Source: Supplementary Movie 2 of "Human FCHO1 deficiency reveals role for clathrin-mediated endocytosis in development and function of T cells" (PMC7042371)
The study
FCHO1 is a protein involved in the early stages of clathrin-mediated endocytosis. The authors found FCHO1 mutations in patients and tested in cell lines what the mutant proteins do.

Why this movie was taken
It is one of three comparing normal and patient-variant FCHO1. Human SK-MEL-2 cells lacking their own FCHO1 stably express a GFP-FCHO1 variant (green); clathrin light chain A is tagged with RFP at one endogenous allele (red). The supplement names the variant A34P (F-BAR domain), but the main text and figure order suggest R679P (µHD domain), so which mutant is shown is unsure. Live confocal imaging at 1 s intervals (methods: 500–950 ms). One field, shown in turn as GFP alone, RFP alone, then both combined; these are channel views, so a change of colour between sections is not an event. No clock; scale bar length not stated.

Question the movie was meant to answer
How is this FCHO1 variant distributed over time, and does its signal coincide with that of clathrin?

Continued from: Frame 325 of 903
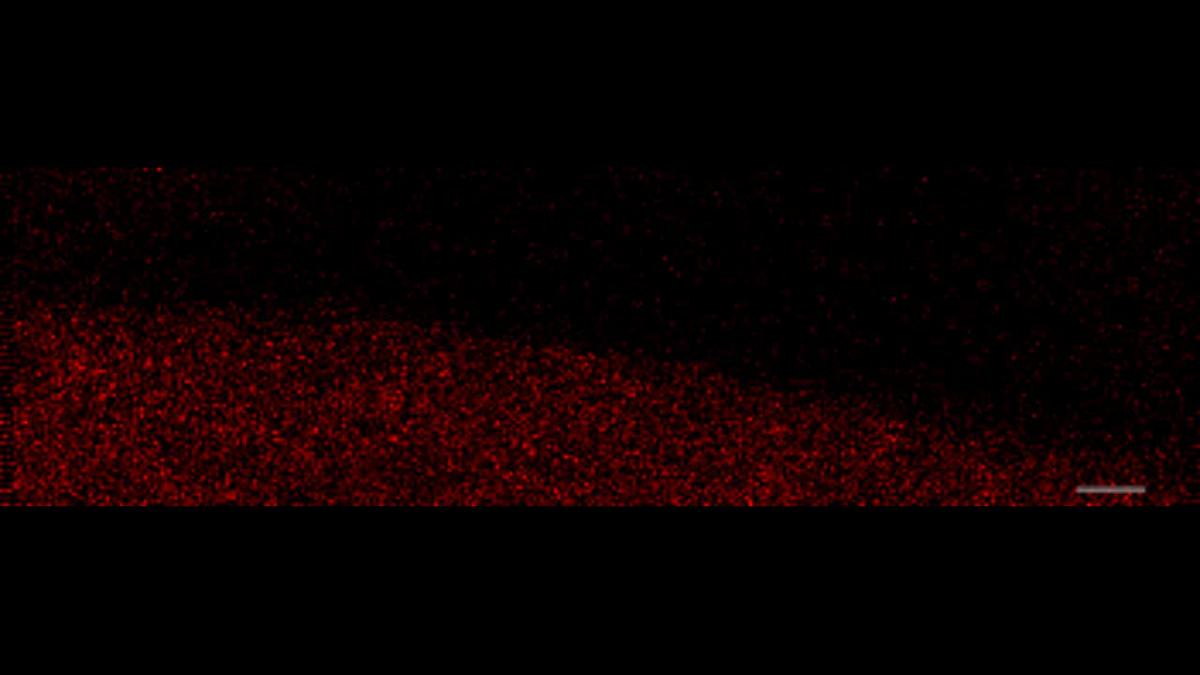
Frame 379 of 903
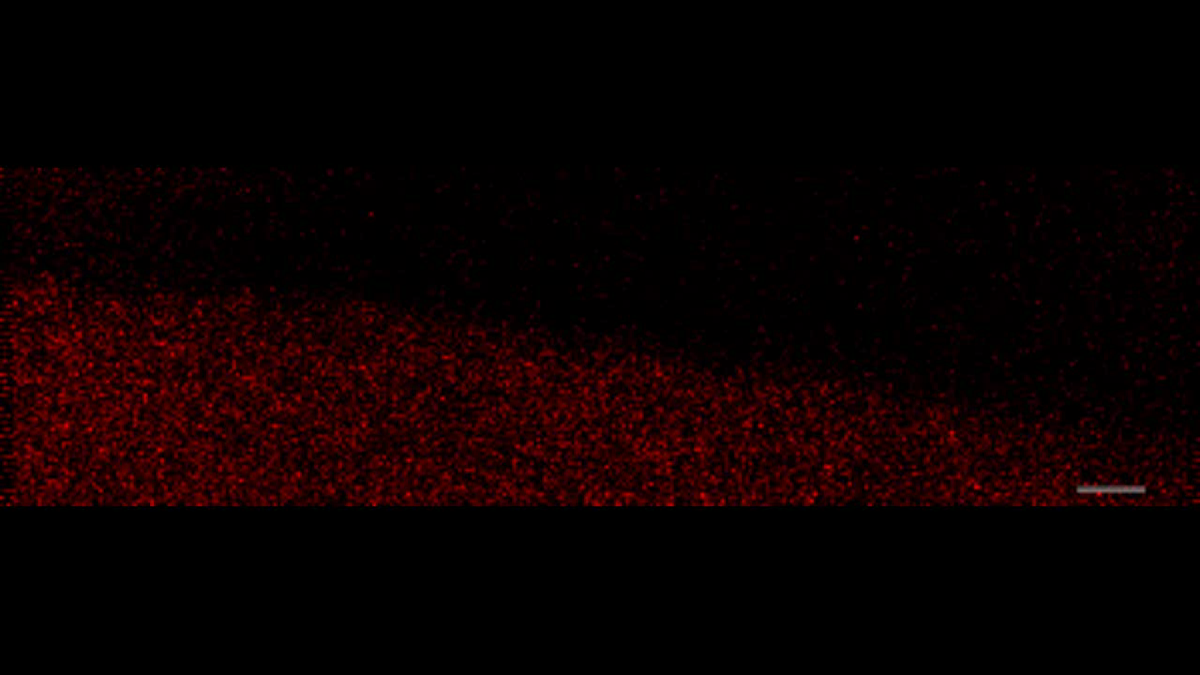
Clathrin still does not visibly assemble into lasting coats over these 54 seconds or so. Brighter clusters of clathrin light chain arise a short way inside the margin, but each has dispersed within about 9 seconds, whereas a typical pit should stay put several times longer. With nearly 80 seconds of the clathrin series now seen, a gap between rounds of pit formation is unlikely; signal too weak to resolve most coats, or a plane off the adherent membrane, remains more likely than a complete absence of pits.

Clathrin on endosomes or the trans-Golgi is hard to distinguish too, and those coats lie away from the surface, which points towards poor sensitivity. The RFP signal in the cell has faded by nearly a fifth since its series began, while GFP held almost steady over the same time, and it is stronger toward the thicker end where GFP is not. RFP bleaching fits this better than GFP bleed-through, though autofluorescence could still contribute.

The cell margin creeps gradually outward, and diffuse signal follows it. This replays the early advance seen with GFP; most of the edge shifts, so drift or focus could contribute.

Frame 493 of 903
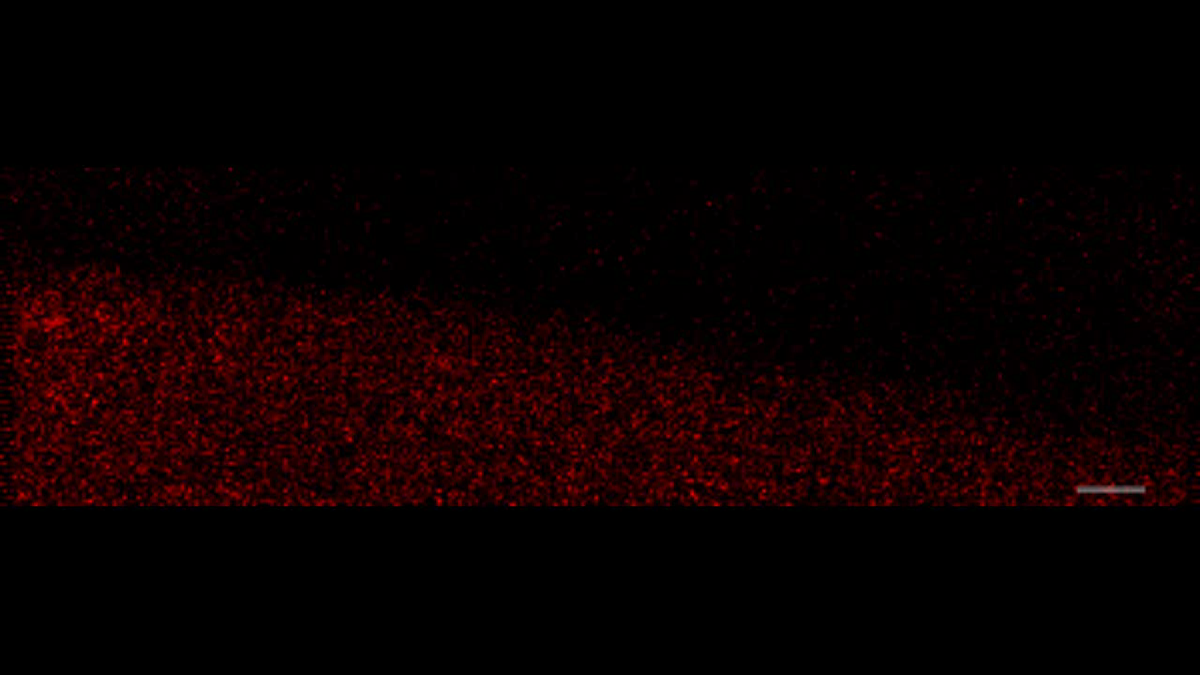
Clathrin now gathers into a few clusters that outlast the noise, so the cell does make some clathrin structures that this view can detect. The clearest lies a short way inside the margin near the thin end: clathrin light chain there reaches about twice the surrounding level and stays in nearly the same place for some 30 seconds, until about frame 414. That lifetime and compact shape would suit a coated pit, though a clathrin-bearing endosome or carrier is possible. The GFP series showed no lasting FCHO1 spot there at the matching time, the first direct sign that clathrin can gather without the mutant.

Beneath the margin at the thicker end, a larger cluster persists from about frame 432 to 468 while shifting and changing shape, more like an endosome or Golgi-derived carrier than a pit. A weaker one deeper in the cell lasts about 15 seconds. Elsewhere clathrin remains a coarse haze, so many coats are probably still missed, and a denser clump at the thicker end in the latest view needs time to prove itself.

A bright body outside the cell passes along the far side of the field for about 15 seconds from frame 471, probably a drifting fragment or vesicle. The margin is almost still for part of the interval, and the signal inside becomes slightly sparser, probably from RFP bleaching.

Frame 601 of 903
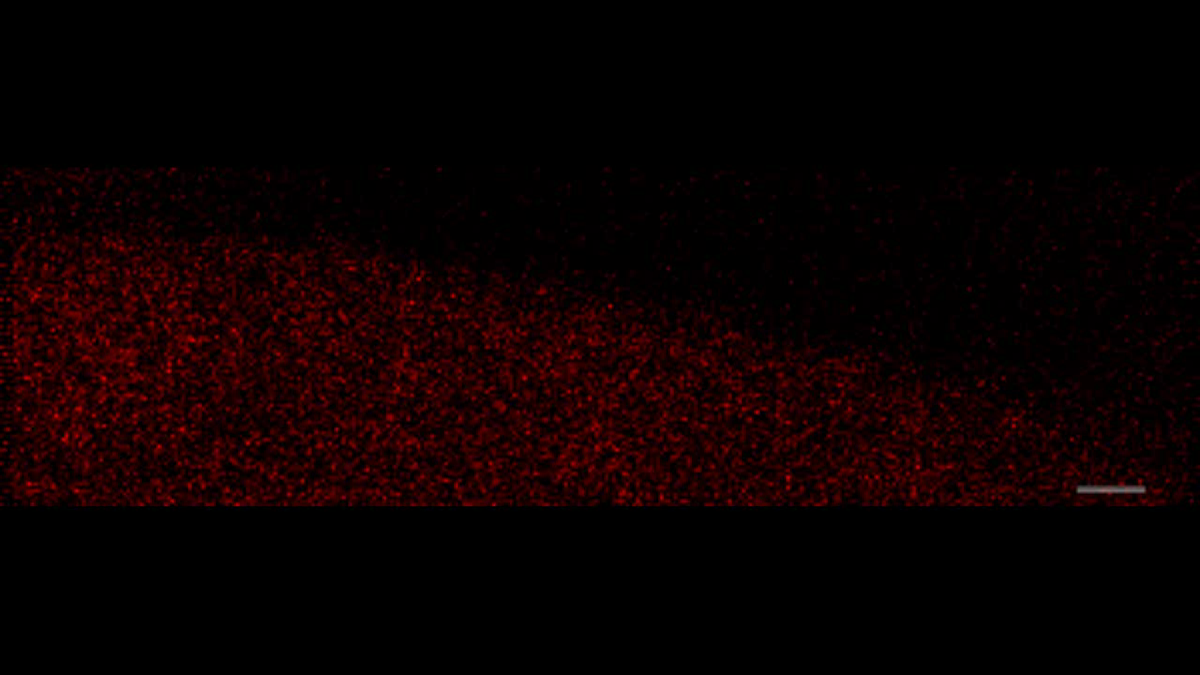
Clathrin again gathers briefly near the margin, but most of it stays a coarse haze over these 108 seconds or so, which bring the RFP series to nearly five minutes. The denser clump of clathrin light chain near the thicker end disperses within 18 seconds. At about frames 580 to 590, a compact cluster stands out close to the margin toward the thin end, at nearly twice the surrounding level, and fades after about 10 seconds. That is short for a typical productive pit; an abortive coat, a late pit leaving the plane or a passing carrier would fit. In the last 8 seconds or so, another patch brightens well inside the cell, where the GFP series showed its rounded dim patch, which suggests a clathrin-bearing organelle.

The series therefore offers a handful of clathrin sites rather than a full map of pits. The GFP series gathered no lasting FCHO1 spot at any of them. Whether pit formation is normal, reduced or mostly undetected remains open, and in the combined view overlap between two diffuse signals would probably reflect shared cytosol.

The cell margin creeps outward, most at the middle and thicker end, and the clathrin haze fills the added area. Slow spreading is plausible, but focus change remains possible.

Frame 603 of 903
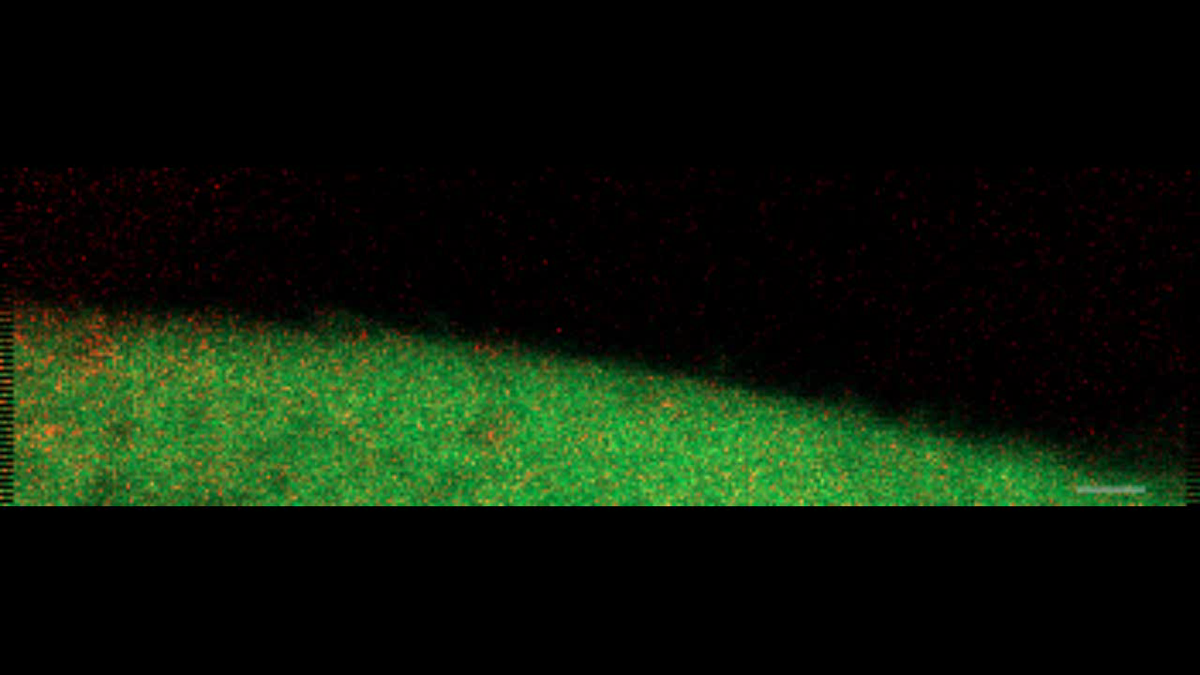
The combined view begins, and the mutant FCHO1 and clathrin share the cytosol without visibly sharing coats. GFP fills the cell evenly to its margin, while clathrin light chain is scattered through it as grain with no matching GFP spots. The margin is back at its early position, so the recording has restarted and the cell has not retracted.

A few patches look relatively rich in clathrin. One farther along, a short way inside the margin, is where the RFP series began with a brief cluster and the GFP series with a dim patch: clathrin is raised there and GFP is lowered, so a clathrin-bearing endosome or Golgi-derived carrier that displaces the soluble mutant is the likeliest reading. Near the thicker end, the patches look clathrin-rich mainly because GFP is lower there, and the clathrin signal itself is hardly above its surroundings. Persistence must decide. The local mismatch with GFP argues against simple bleed-through at the first patch.

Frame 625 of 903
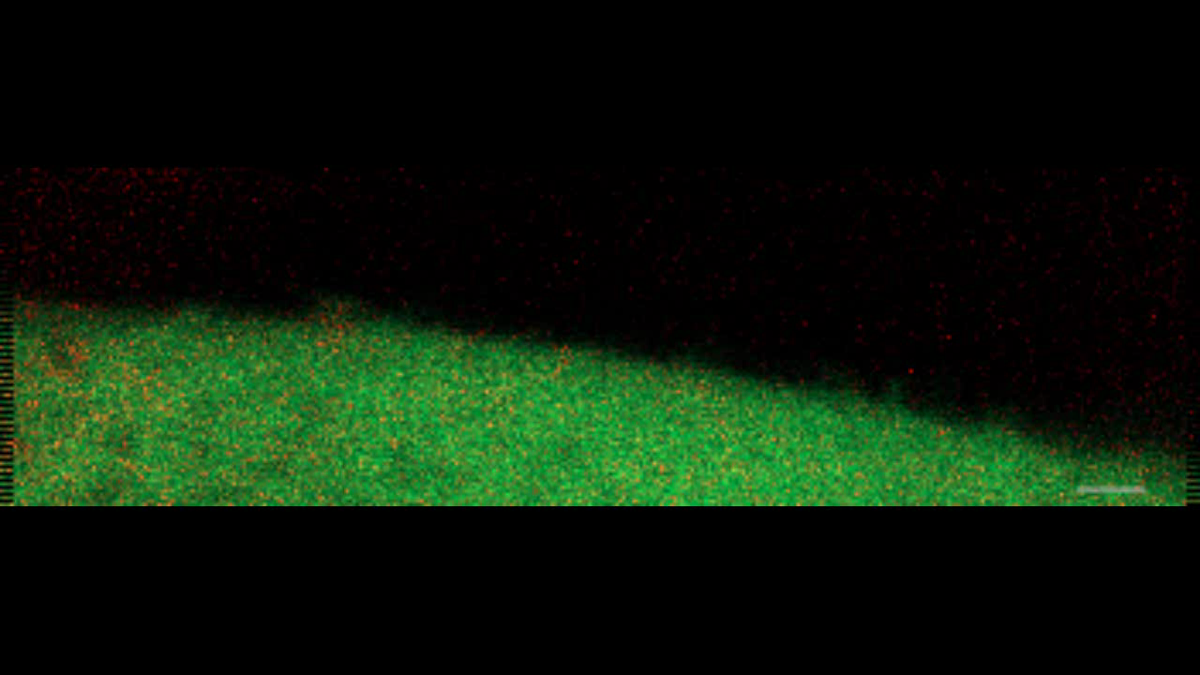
A clathrin-bearing organelle probably passes through the focal plane here, and the mutant FCHO1 stays out of it. A short way inside the margin, a compact patch poor in GFP shifts slightly over about 7 seconds, then blends into the cytosol by about 11. It matches the dim patch that faded early in the GFP series. Clathrin light chain is itself raised there by about a third for the first 5 seconds, so the contrast is not just unmasked by low GFP. An endosome or Golgi-derived carrier fits better than a coated pit, because it appears large enough to displace cytosol, it moves, and it lies inside the margin.

Near the thicker end, GFP-poor patches recur and one is rounded by the end, probably another organelle. It looks clathrin-rich, but the clathrin signal there is no higher than in the cytosol around it, so lower GFP alone accounts for its look. The mutant otherwise remains cytosolic, with no lasting spot shared with clathrin, while the margin advances as in the GFP series.

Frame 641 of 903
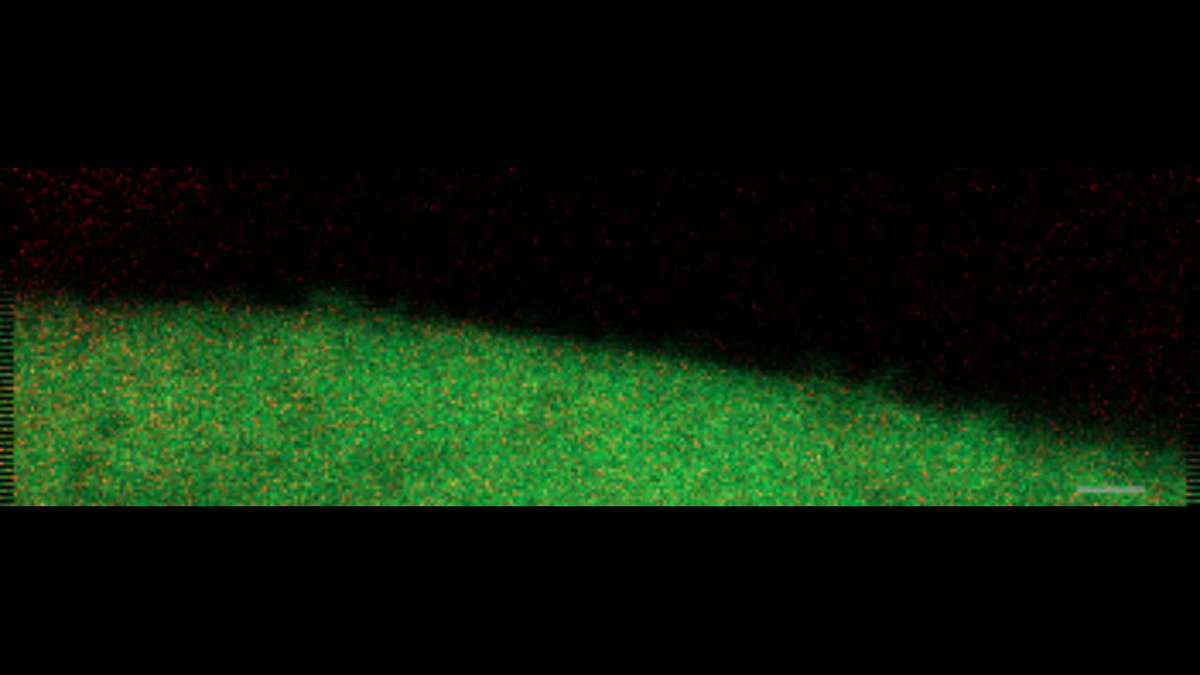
The mutant FCHO1 and clathrin still share only the cytosol over these 16 seconds or so, with no lasting spot containing both. The rounded, GFP-poor patch near the thicker end loses its shape within about 3 seconds, though a dimmer GFP-poor area stays beneath the margin there; clathrin is not raised in it, so it is probably an organelle without much coat. Clathrin-rich grain under the nearby projection is equally brief, too short-lived for a typical coated pit.

Deeper at that end, a GFP-poor streak appears by about 8 seconds, matching the stretched dim patch seen in the GFP series, and gives way to small rounded dim patches. These show no clathrin enrichment, and most hold slightly less clathrin signal than the surrounding cytosol, as expected if an organelle displaces soluble triskelia along with the mutant.

One projection farther along the margin lowers and broadens, while the one nearer the thicker end persists. The mutant stays dim in both, again following volume rather than membrane curvature.

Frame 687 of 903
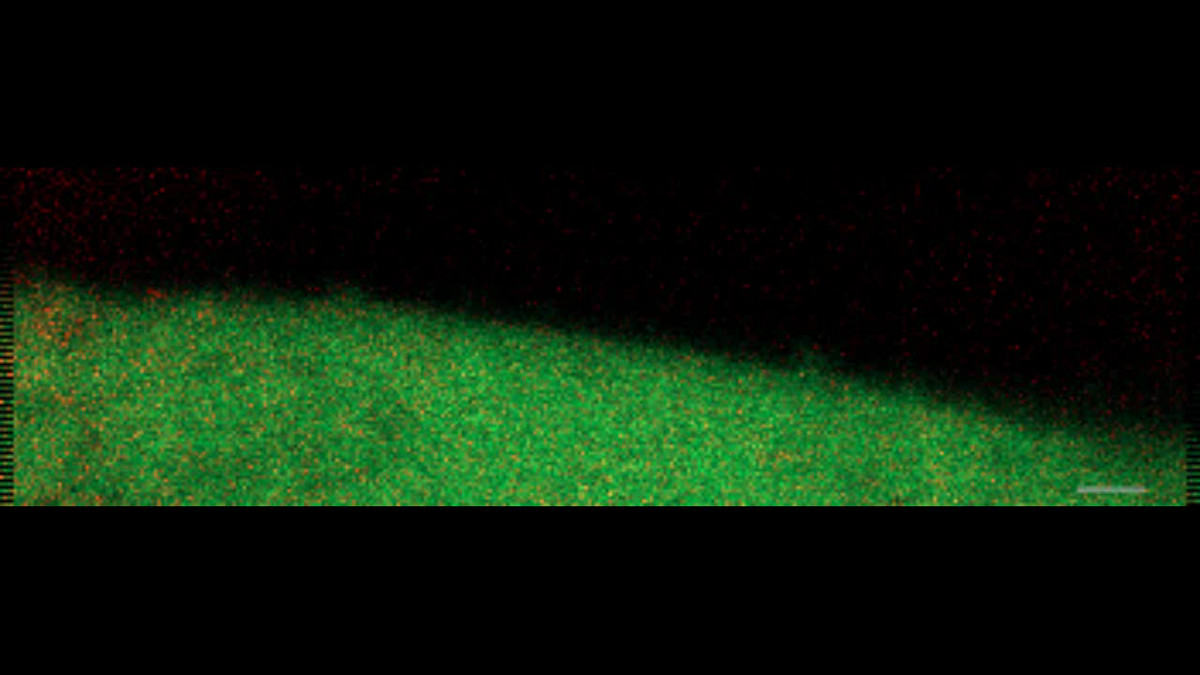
Organelles probably shift beneath the margin at the thicker end, and the mutant FCHO1 remains excluded or dilute there, but they do not clearly carry clathrin. A GFP-poor patch that looks rich in clathrin light chain appears within about 8 seconds, weakens by about 23, then gives way to a sharply GFP-poor body with clathrin grain beside it, and a clathrin-rich cluster lies nearby at the end. The clathrin signal in these patches is no higher than in the cytosol around them for more than a moment, so lower GFP, together with clathrin haze that is generally stronger toward this end, explains most of the contrast.

The changing size and position of the GFP-poor areas suit endosomes, lysosomes or other membranes moving through the plane, not a coated pit. No compact spot shared by both proteins persists.

The margin creeps outward, while one projection sharpens and subsides and one of the pair farther along flattens, replaying the GFP series. The mutant still stays dim in these protrusions.

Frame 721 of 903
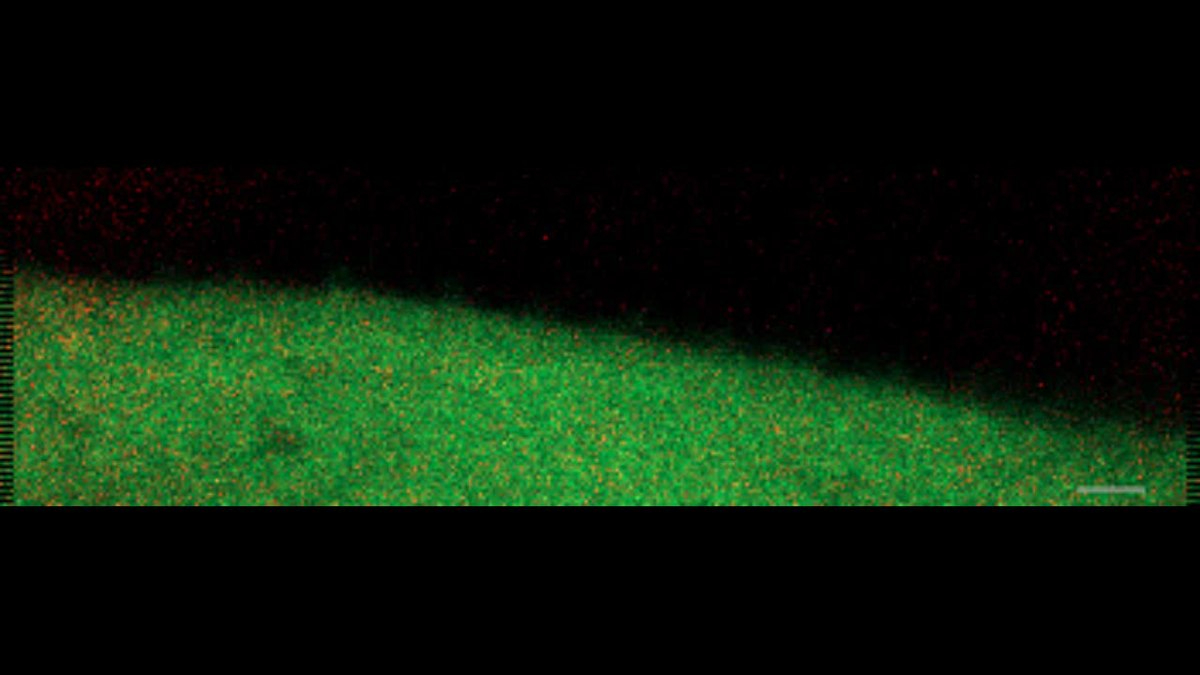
Clathrin gathers near the thin end of the cell without the mutant FCHO1. A short way inside the margin, a compact cluster of clathrin light chain, about twice the surrounding level at its peak, holds nearly the same place for most of the interval, the same cluster seen in the RFP series. GFP there stays within a few per cent of its surroundings when clathrin peaks. The lifetime of about 30 seconds would suit a coated pit on the sloping cell surface, although an endosome or carrier cannot be excluded. A second, weaker cluster farther from that end lasts about 10 seconds, also without raised GFP.

Deeper in the cell, a loose GFP-poor area tightens over the last 10 seconds or so into a compact dark patch, matching the one in the GFP series. Clathrin grain is scattered around and within it but is not raised. A lysosome, mitochondrion or uncoated vacuole could exclude cytosol this way, so the dim patches are probably a mixture, only some carrying clathrin.

Beneath the margin at the thicker end, clathrin haze remains broadly stronger, and a tighter clump there at about 17 seconds has gone by the next view. The nearby projection narrows and stands up while the one farther along sinks back, and the mutant stays dim in both. Nearly two minutes into the combined view, no lasting spot contains both proteins.

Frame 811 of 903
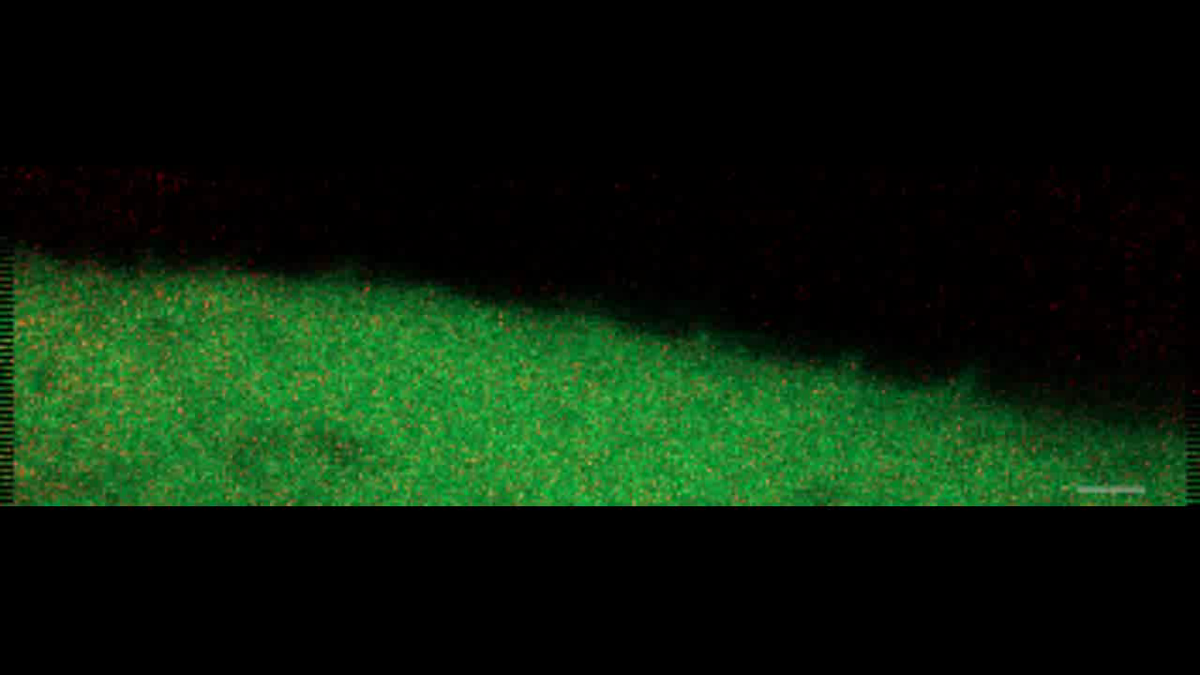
A clathrin-bearing organelle probably moves beneath the margin at the thicker end, and the mutant FCHO1 is thinned out there rather than gathered. A cluster of clathrin light chain, about one and a half times its surroundings, persists from roughly 12 to 48 seconds into the interval while shifting and changing shape, with GFP lowered by up to about a tenth. That suits an endosome or Golgi-derived carrier better than a pit. A smaller clathrin cluster deeper in the cell lasts about 15 seconds without any rise in GFP. The broader clathrin haze at the thicker end then fades, as does the RFP haze outside that end, so background and bleaching explain part of what remains.

Near the thin end, a protrusion rises within 15 seconds, leans over and ends as a point, probably supported by actin. Neither protein concentrates in it. The margin shifts outward mainly in the last half-minute, as in the GFP series. Deeper in, the compact dark patch breaks up and a broader, elongated one forms without clathrin enrichment, more like uncoated organelles.

The bright body outside the cell passes again, for about 15 seconds from roughly 50 seconds in. It is strong with RFP and only faint with GFP, unlike the cell itself, so autofluorescent debris is likelier than a cytosol-filled piece of a GFP-expressing cell. About three and a half minutes into this view, no spot shared by FCHO1 and clathrin persists.

